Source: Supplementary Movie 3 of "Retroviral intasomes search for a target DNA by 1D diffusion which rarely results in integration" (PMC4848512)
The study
The authors use single-molecule imaging of purified components, with no cells, to ask how a retroviral intasome (integrase protein bound to viral DNA ends) finds and joins to a target DNA.

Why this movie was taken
It belongs to long recordings of wild-type intasomes on linear 24 kb lambda-based DNA, stretched by flow and attached by its ends to a flow-cell surface. Flow was stopped before imaging by prism-type TIRF, which lights only about 200–250 nm above the surface. Green is Cy3 on the viral U5 DNA in the intasome; some green spots may be stuck to the surface. Red is Sytox orange-stained DNA, a static image taken after tracking and overlaid, so it cannot show DNA changing during the movie. Green lines are the path of one particle tracked with DiaTrack software. One frame per 0.5 s, 266 frames; printed clock 0.0 to 132.5 s. Scale bar 2 µm.

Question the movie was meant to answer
How does a single labelled intasome move over time, in which directions, and does its motion change?

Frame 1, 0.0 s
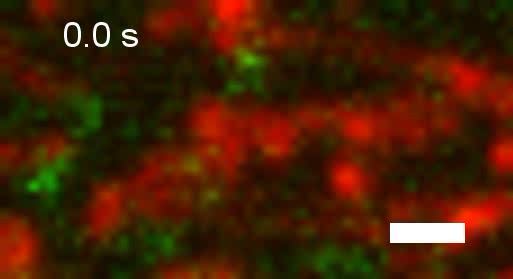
The intasome is the machine a retrovirus uses to insert its genome. In PFV, four integrase subunits hold two viral DNA ends together, and structural work shows that the inner pair carries the active sites that join those ends to a sharply bent target DNA. Before that chemistry, the complex must find a site, and integrase burns no ATP, so any travel should be driven by thermal motion. It could slide along the helix, perhaps following its groove, make short hops, or repeatedly collide from solution. With flow stopped, sliding should appear as back-and-forth steps confined to the DNA's line, while an arrest could mean tight capture, integration or sticking to the surface.

At the start, no search can yet be read: no path has been drawn, and one frame cannot separate bound from moving complexes. Sytox-stained DNA forms an uneven band running obliquely across the field, possibly more than one molecule. Weak Cy3 signal overlaps its lower stretch, so an intasome may already be on the DNA there, though chance overlap or background is possible. The stronger Cy3 patches lie mostly off the stained DNA and are probably surface-stuck complexes. Cy3 marks viral DNA, so it reports location, not whether joining has occurred.

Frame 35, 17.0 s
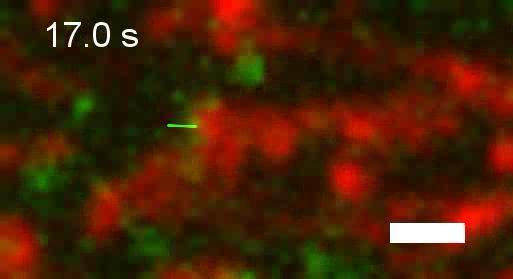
An intasome arrives at the DNA at 15.5 s: a compact Cy3 spot appears within one frame on the edge of the bend in the stained band, where nothing as bright had been seen. It most likely diffused in from solution and made weak, nonspecific contact with the DNA backbone, though a complex already bound to slack DNA could also have swung into the illuminated layer. Its Cy3 is dim and smeared at 16.0 s, lies beside the band at 16.5 s, about 1 µm from where it first appeared, and is back at the DNA's edge by 17.0 s, when the first track is drawn.

The track spans roughly 0.75 µm, equal to a little over 2 kb of fully extended DNA. It lies mostly beside the stain, so it could be a first slide, a hop or a swing of the DNA itself. The static overlay blurs that distinction, and one segment cannot show whether motion is random or biased.

The weak Cy3 on the lower stretch flickers about the same points, so it is probably one or two faint, separate complexes. The off-DNA patches persist in place, supporting surface-stuck complexes.

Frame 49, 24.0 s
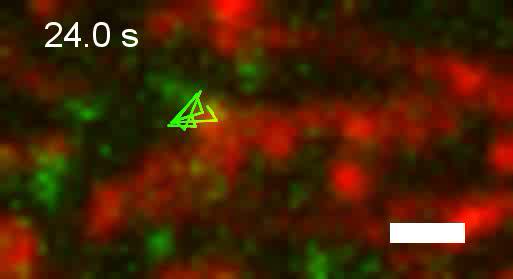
The intasome now shuttles back and forth around its contact point, as expected for a complex driven by thermal collisions rather than a motor. From 17 to 23 s its path reverses repeatedly, mostly between a point beside the bend and one about 1.2 µm away, then reaches the stained edge; no clear new segment appears by 24 s.

The intasome has explored roughly 1.3 by 1 µm in seven seconds. A free complex this size should diffuse tens of square micrometres per second and leave the illuminated layer within milliseconds, so the confinement favours a loose hold on DNA. Its positions spread nearly twice as far parallel to the lower stretch of DNA, about 0.45 µm, as across it, which fits sliding. The sideways spread is also real, because surface-stuck complexes in the same field scatter by only about 0.1 µm. Swaying of slack DNA or short hops probably contribute, and would explain why the path lies beside the stain. Such continued mobility gives no sign of stable capture yet.

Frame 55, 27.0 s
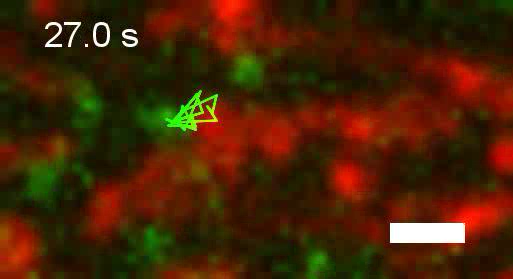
The intasome keeps shuttling over the ground it has already covered rather than travelling onward along the DNA. Its path runs up the stained edge at the bend by 24.5 s, swings back by 25.0 s, then makes shorter, reversing steps. By 27.0 s its Cy3 signal is bright at the end of the track farthest from the stain. Reversals without net progress still fit thermal motion.

The lack of spread is informative. Strokes approaching 1 µm per half-second, if made by sliding, imply a one-dimensional diffusion coefficient near 1 µm²/s, so ten seconds of free sliding should typically carry it 4–5 µm. The track still spans only about 1.35 µm. Localisation error cannot account for the strokes, since stuck complexes nearby jitter by only about 0.1 µm, so something is probably limiting the motion. An intasome held near one site on slack, swaying DNA would look like this, which weakens my earlier preference for sliding. The shorter recent steps are too few to call an arrest.

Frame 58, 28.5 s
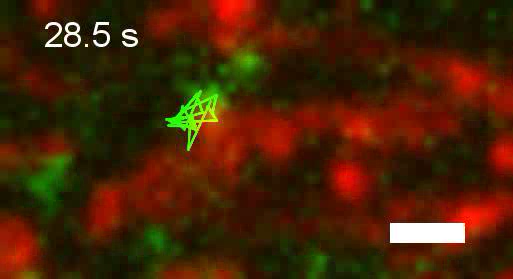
The intasome swings out of the ground it was covering in its longest stroke so far, so it is still mobile. Its Cy3 signal is faint at 27.5 s, overlaps the lower stretch of stained DNA at 28.0 s, about half a micrometre beyond the old cluster, and is back beside the bend by 28.5 s. That return covers about 1.6 µm in half a second, roughly along the oblique line of the DNA though steeper.

An excursion followed at once by a reversal fits thermal sliding or hopping on DNA, but slack DNA could also swing a complex held at one site this far and pull it back. Movement alone therefore does not show that the intasome is still searching. The dimming could reflect motion blur or a brief move away from the surface. The faint Cy3 source already on this lower stretch is unlikely to have misled the tracker, because the signal at 28.0 s is clearly brighter and the old cluster is empty at that moment. A single stroke still cannot set the diffusion rate.

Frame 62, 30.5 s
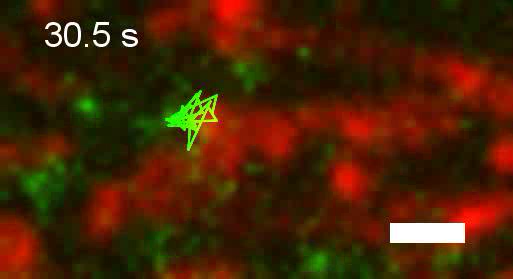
The intasome is back on its old ground and takes no further excursion, so it still shows loose, local mobility rather than progress along the DNA. From 28.5 to 30.5 s the outline of its path does not grow. The added segments thicken the part farthest from the stain, within roughly 0.6 µm, and faint Cy3 lies beside that end at 30.5 s. Repeated return fits a complex tethered to swaying DNA, or one whose sliding is locally limited. It is not an arrest, because overlapping lines hide individual steps.

Weak Cy3 also persists on the lower DNA stretch, about 0.4 µm beyond the tip of the 28.0 s stroke, while the tracked intasome is elsewhere. It is therefore a separate, fainter source, probably another complex that stays put. The contrast is useful: this neighbour keeps its place while the tracked intasome covers more than a micrometre.

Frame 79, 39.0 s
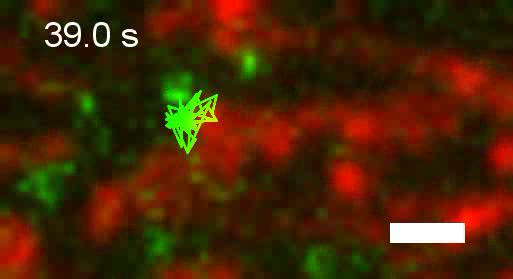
The intasome stays confined near the bend, and its motion spreads more across the DNA than before rather than carrying it along. Until 35.0 s its path adds little new ground. Between 36.0 and 39.0 s it adds steeper strokes, swinging between the side away from the lower DNA and the earlier 28.0 s turning point, with bright Cy3 at that lower end at 37.0 and 38.0 s and on the off-DNA side at 37.5 s.

After 23 s, free sliding at the roughly 1 µm²/s I estimated should typically have carried the intasome 6–7 µm, yet the path spans only about 1.7 µm. Its positions differ by about 0.8 µm after half a second and by no more after several seconds, so its strokes cannot be turned into a sliding rate. An intasome held at, or sliding over, a short stretch of slack, swaying DNA fits better.

The faint fixed Cy3 nearby does not explain the downward strokes, because the signal there brightens and the off-DNA side empties each time. At 39.0 s, Cy3 beside the cluster is brighter, probably from slower motion or an approach to the surface. One bright frame is not capture.

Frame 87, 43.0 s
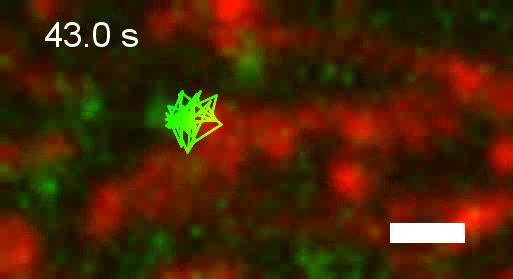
The intasome keeps ranging over the same confined patch and crosses it within a second or so. Its Cy3 sits at the off-DNA turning point at 39.0 s, at the stained edge of the bend at 40.0 s, where it is especially bright, and on the lower DNA at 40.5 s, about 1.6 µm from where it began. The path gains a stroke to the off-DNA side and a loop along the stained edge to match; no clear new ground is added after that.

The brightening at 39.0 s was fleeting, so it does not indicate slowing.

After 27 s the path spans about 1.5 by 1.7 µm, nearly as wide as it is long. Pure sliding on straight DNA should give an elongated path, so sway of slack DNA with a bound or locally sliding intasome fits better. Cy3 is still shifting around the cluster at 42.5–43.0 s, so there is no arrest.

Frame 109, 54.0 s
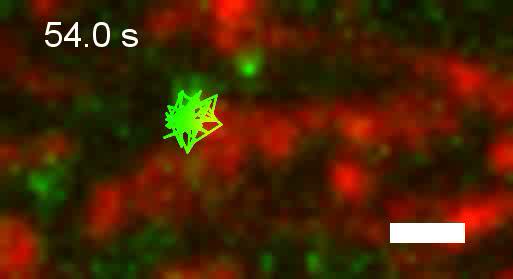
The intasome remains mobile but confined near the bend, with no sustained travel along the DNA. By 46.5 s its path gains one short stroke toward the lower DNA stretch, extending the explored area only about 0.1 µm; later segments mostly thicken the interior. At 54.0 s diffuse Cy3 lies over the opposite, off-DNA edge, so the complex has probably crossed the patch again rather than stopped.

After 38 s the path spans only about 1.6 by 1.7 µm. Even unhindered sliding at 0.05 µm²/s would typically carry it about 1.9 µm from its start, so this plateau strengthens the case for a bound or locally sliding intasome carried by slack, fluctuating DNA. Cy3 spilling beyond the drawn path at 46.5 and 54.0 s suggests that the complex also moves within a single exposure. The separate Cy3 spots nearby flicker in brightness but keep their places to within about 0.1 µm, so they are probably surface-stuck, and their steadiness shows that the tracked intasome's motion is real.

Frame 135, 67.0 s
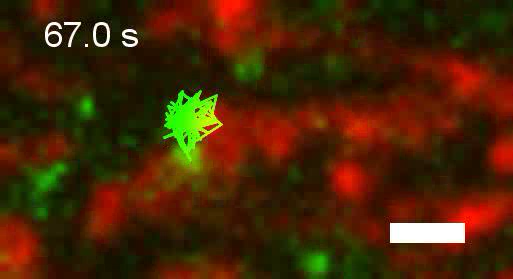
The intasome stays confined near the bend but swings repeatedly between its edges. Its Cy3 reaches the stained side of the bend at 55.0 s and the lower DNA stretch at 59.0 s, where it is bright, although the outline of the path barely grows through 65.0 s. By 67.0 s a stroke passes the old lower turning point by about 0.25 µm, with bright, diffuse Cy3 over its tip. That signal far outshines the faint fixed source already there, so the displacement is real.

More than fifty seconds after contact, the path spans only about 1.6 by 1.9 µm. A small extension after a long plateau is what rare, large thermal fluctuations of slack DNA would produce, and a short slide along it could do the same. It is not yet travel.

Nor does mobility rule out capture: an intasome firmly held, or even joined, at a site on swaying DNA would move too, and Cy3 reports only position. A separate Cy3 spot flickering well off the path is probably another complex or background.

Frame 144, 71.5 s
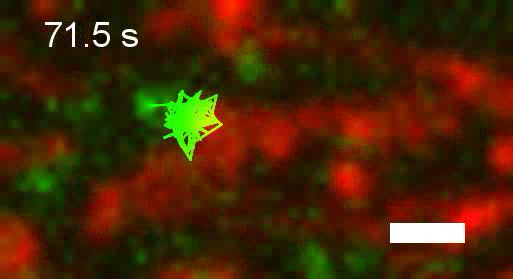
The intasome stays confined near the bend until 71.0 s, then by 71.5 s swings to the side away from the stained DNA, its farthest reach in that direction so far. The new stroke passes the old edge of the path by nearly 0.5 µm, and a compact Cy3 patch lies over its tip, supporting a real displacement. The other Cy3 spot farther out is still faintly visible, so the tracker probably has not jumped to it.

The tip lies roughly 1.3–1.5 µm from the axis of the lower stained stretch, so sliding along DNA in its imaged position cannot explain it. Slack DNA could have swung the bound complex there, or the intasome could have hopped off briefly; a DNA segment missed by the later static stain is also possible. Faint Cy3 near this side at 69.0 and 70.0 s hints that it had already visited. After 56 s the path still spans only about 2 µm each way, and one outlying frame is not evidence of looser confinement, directed travel or arrest.

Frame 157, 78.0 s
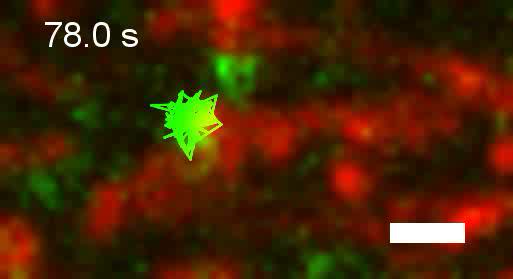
The intasome drops back from its outlying excursion and resumes local wandering, as if held by something elastic. By 72.5 s the far Cy3 patch beyond the path is gone, and the outline does not grow through 78.0 s. Cy3 lies at the side away from the stained DNA at 77.0 s and over the lower DNA stretch at 78.0 s. If both signals are the tracked complex, it crossed about 1.3 µm in a second.

Prompt return after a rare long stroke fits slack DNA, which thermal kicks stretch and entropic elasticity pulls back, carrying a bound or locally sliding intasome.

A second event happens nearby at 78.0 s: a bright Cy3 spot appears within one frame near the upper stained DNA, about 0.65 µm from the complex that has sat there throughout, which keeps its own place and brightness. This is most simply another intasome arriving from solution. The track does not jump there.

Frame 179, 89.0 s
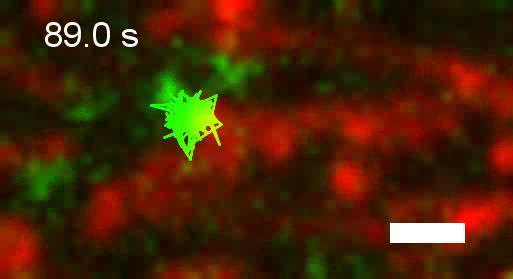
The intasome keeps wandering locally near the bend. By 82.5 s its path gains one new stroke onto the stained DNA there, reaching about 0.4 µm past the old edge, with faint Cy3 beside its tip; little else in the outline grows through 89.0 s. At 84.5 s its Cy3 is bright at the opposite, off-DNA edge, so it has crossed the patch again.

Cy3 overlaps the DNA-side edge at 87.0 s, then a brighter patch appears just beyond the off-DNA edge at 89.0 s. If both are the same complex, it crossed nearly 2 µm in two seconds, so it has not arrested. After 73 s the path still spans only about 2 µm each way: a dense core with rare spikes in several directions, as expected for a bound or locally sliding intasome on slack, elastic DNA.

The complex that arrived near the upper stained DNA at 78.0 s is still there at 89.0 s, next to the older spot. It stays at one point, so it is probably stuck to the surface, and it shows how still a held-down intasome looks beside the tracked one.

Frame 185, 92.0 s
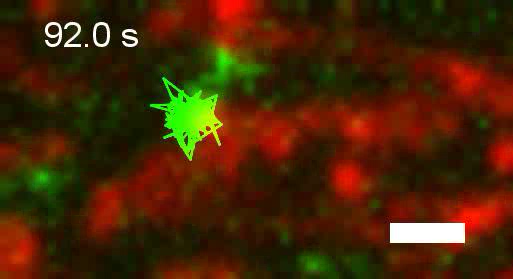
The intasome is thrown out to the side away from the stained DNA and pulled straight back, so it stays mobile but loosely held near the bend. A stroke drawn by 90.0 s passes the old edge of its path by about 0.6 µm, and a return stroke follows by 90.5 s. The tip lies close to where Cy3 brightened at 89.0 s, and faint Cy3 is there again at 90.5 s, so the displacement is probably real.

This excursion runs almost perpendicular to the lower DNA stretch, so sliding along the DNA as imaged cannot explain it. Elastic recoil of slack DNA carrying a bound complex fits; a brief hop off and back remains possible.

After 76 s the longest dimension of the path is only about 2.3 µm, with no onward travel or arrest. At 92.0 s diffuse Cy3 lies between the path and the nearer of the two fixed spots by the upper DNA. Since those spots hold their places, it is probably the tracked complex swinging that way.

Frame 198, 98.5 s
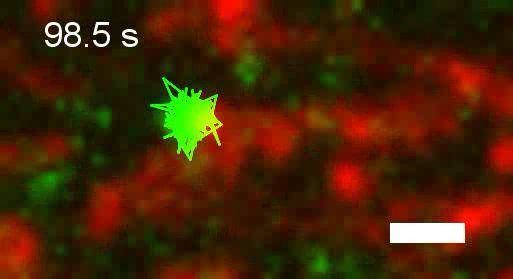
The intasome keeps roaming its confined patch without onward travel or arrest. Its path gains a short stroke beside the lower turning point by 94.0 s and a few small strokes at the opposite side; its overall extent stays about 1.9 by 2.2 µm. Its Cy3 alternates sharply: near the lower edge at 92.5 s, the off-DNA side at 93.5 s, the lower DNA at 95.0 s and the off-DNA side again at 95.5 s. That last crossing covers nearly 2 µm in half a second, and the signal at each turn is brighter than the faint source on the lower DNA, so the swings are probably one complex.

About 83 s after contact, persistence itself is informative: if this is one complex throughout, its hold on DNA is long-lived, whereas a hop into free solution would rarely return to the same micrometre-sized patch. A complex fixed on, or sliding over a short stretch of, slack DNA remains most likely.

The Cy3 between the path and the upper spots is gone by 92.5 s, so lasting contact is unlikely. The newer upper complex goes dark for the single frame at 98.5 s, as a single blinking dye molecule would; the older one beside it does not.

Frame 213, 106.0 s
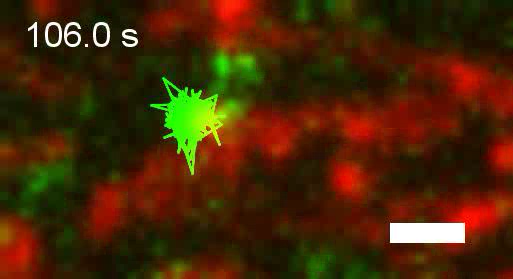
The intasome makes its longest swing over the lower DNA so far. Its Cy3 is on the off-DNA side at 104.0 s and by 104.5 s a compact spot sits at the tip of a new stroke that passes the old lower edge by about 0.4 µm, roughly 2 µm away. The spot leaves that tip by 105.0 s. By 106.0 s bright Cy3 lies at and just beyond the stained edge of the bend, where the path gains a small stroke, so the complex is still mobile. The faint fixed source on the lower stretch lies close to the 104.5 s tip, but it is dimmer than this spot, so a real excursion is more likely than a false link.

A rare stroke that returns within about half a second still fits a bound or locally sliding intasome on slack, elastic DNA. About 90 s after contact the path spans about 2 by 2.6 µm, without onward travel.

The two upper complexes, about 0.65 µm apart, stay in place. At 106.0 s they are distinct from the signal at the bend, so that signal probably belongs to the tracked intasome.

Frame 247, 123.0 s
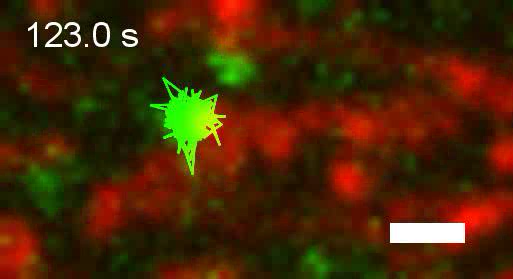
The intasome shows no onward travel and no arrest: for 17 s the outline of its path does not grow, staying about 2 by 2.6 µm some 107 s after contact, while its Cy3 keeps changing sides. A similar quiet spell ran from 46.5 to 65.0 s and ended in a new excursion, so this one need not mean a change in binding. On slack DNA with elastic recoil, record-breaking swings should become rarer even if the motion is unchanged.

The Cy3 seen beyond the DNA-side edge at 106.0 s moves to the off-DNA side by 107.5 s, lies near the lower DNA at 111.0 s, and is back on the off-DNA side at 117.0 and 120.0 s. Weaker signals at 122.5 s by the lower DNA and at 123.0 s on the far side suggest another crossing of well over a micrometre. The complex is therefore probably still bound, fluorescent and swinging, although the dense track hides every step inside it.

The two upper complexes vary in brightness but keep their positions, as surface-stuck intasomes should.

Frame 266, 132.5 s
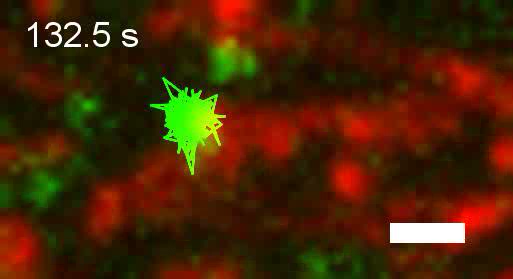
The intasome is still moving at the end of the recording, locally and without direction, probably held on slack DNA that thermal kicks keep swinging. Its Cy3 brightens at the lower off-DNA edge of the patch at 128.0 s, where small new strokes appear by 129.5 s. At 132.5 s another small stroke reaches the DNA-side edge with Cy3 at its tip, about 1.2 µm away. Both signals match the path, so the complex has neither bleached nor left.

About 117 s after contact, the outer limits remain about 2 by 2.6 µm, with a dense, nearly round core and rare spikes. Motion therefore reverses constantly but shows no lasting change: no sustained sliding and no clear stop. Fixed attachment, even completed joining, or sliding over a short stretch would all fit. A complex stuck to the surface would not: the stuck ones in this field scatter by only about 0.1 µm, against about 0.4 µm in each direction for this one while it could be followed. The static DNA image never shows the sway directly.

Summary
A PFV intasome burns no ATP to find a target, so thermal motion must carry it along or between DNA segments until integrase can join the viral ends. A compact Cy3 spot appeared at the bend in the stained DNA at 15.5 s, probably an arrival from solution; the drawn path began by 17.0 s. The complex then reversed repeatedly within one patch. At first it ranged further along the lower DNA than across it, but by 43.0 s its path spanned about 1.5 by 1.7 µm and nearly stopped growing. Rare strokes left this core and returned within a second or so: over the lower DNA stretch (28.0, 67.0 and 104.5 s), and away from the stained DNA (71.5 and about 90 s). The outer limits stayed near 2 by 2.6 µm from about 105 s to 132.5 s.

The likeliest picture is an intasome fixed on, or sliding over a short stretch of, slack DNA. A surface-stuck complex is unlikely: stuck ones in this field scatter by about 0.1 µm, against about 0.4 µm in each direction here. Another intasome arrived nearby at 78.0 s and then stayed still.

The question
The movie answers partly. The tracked complex moves back and forth in many directions around a stable centre, with no lasting drift along the DNA. The frames at 28.5 and 67.0 s show the confined path, 92.0 s shows strokes across the DNA's line, and 132.5 s shows the nearly round core with rare spikes. Positions half a second apart already differ by about 0.8 µm, and early positions seconds apart differ by no more, so no sliding rate can be read. Beyond the early rounding of the patch, which few positions support, I saw no sustained change: no long slide and no clear arrest. The movie cannot separate local sliding from DNA sway, because the DNA image is static. It does not show whether integration occurred.

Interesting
The motion is nearly as wide across the DNA as along it. In a companion recording the authors read sideways motion after a halt as a point on DNA tethered at both ends, after half-site integration, yet that complex then scatters by less than 0.1 µm. Here the DNA may be much slacker, or perhaps held at one end only. Confidence is moderate that the motion is real, low for its cause. Image DNA and intasome together at several tensions; sway should shrink as tension rises, and a one-ended tether should trail when flow resumes.

The signal stays near one site for about 117 s. This could mean tight capture or completed joining. Persistence alone does not require joining: in other work on supercoiled DNA, captured PFV intasomes stayed in contact for hours while repositioning within seconds, even with joining blocked [PMC6802197]. Confidence is moderate for persistence, low for cause. Compare catalytically inactive intasomes, then challenge with high salt or protein denaturant: joined viral DNA should remain.

Rare strokes leave the core and return promptly. Most carry their own Cy3 at the tip, so they are probably real: elastic recoil, short slides or hops. Confidence is low on which. Faster, brighter imaging could resolve the route, and varying salt could test hopping, which should become more frequent as binding weakens.

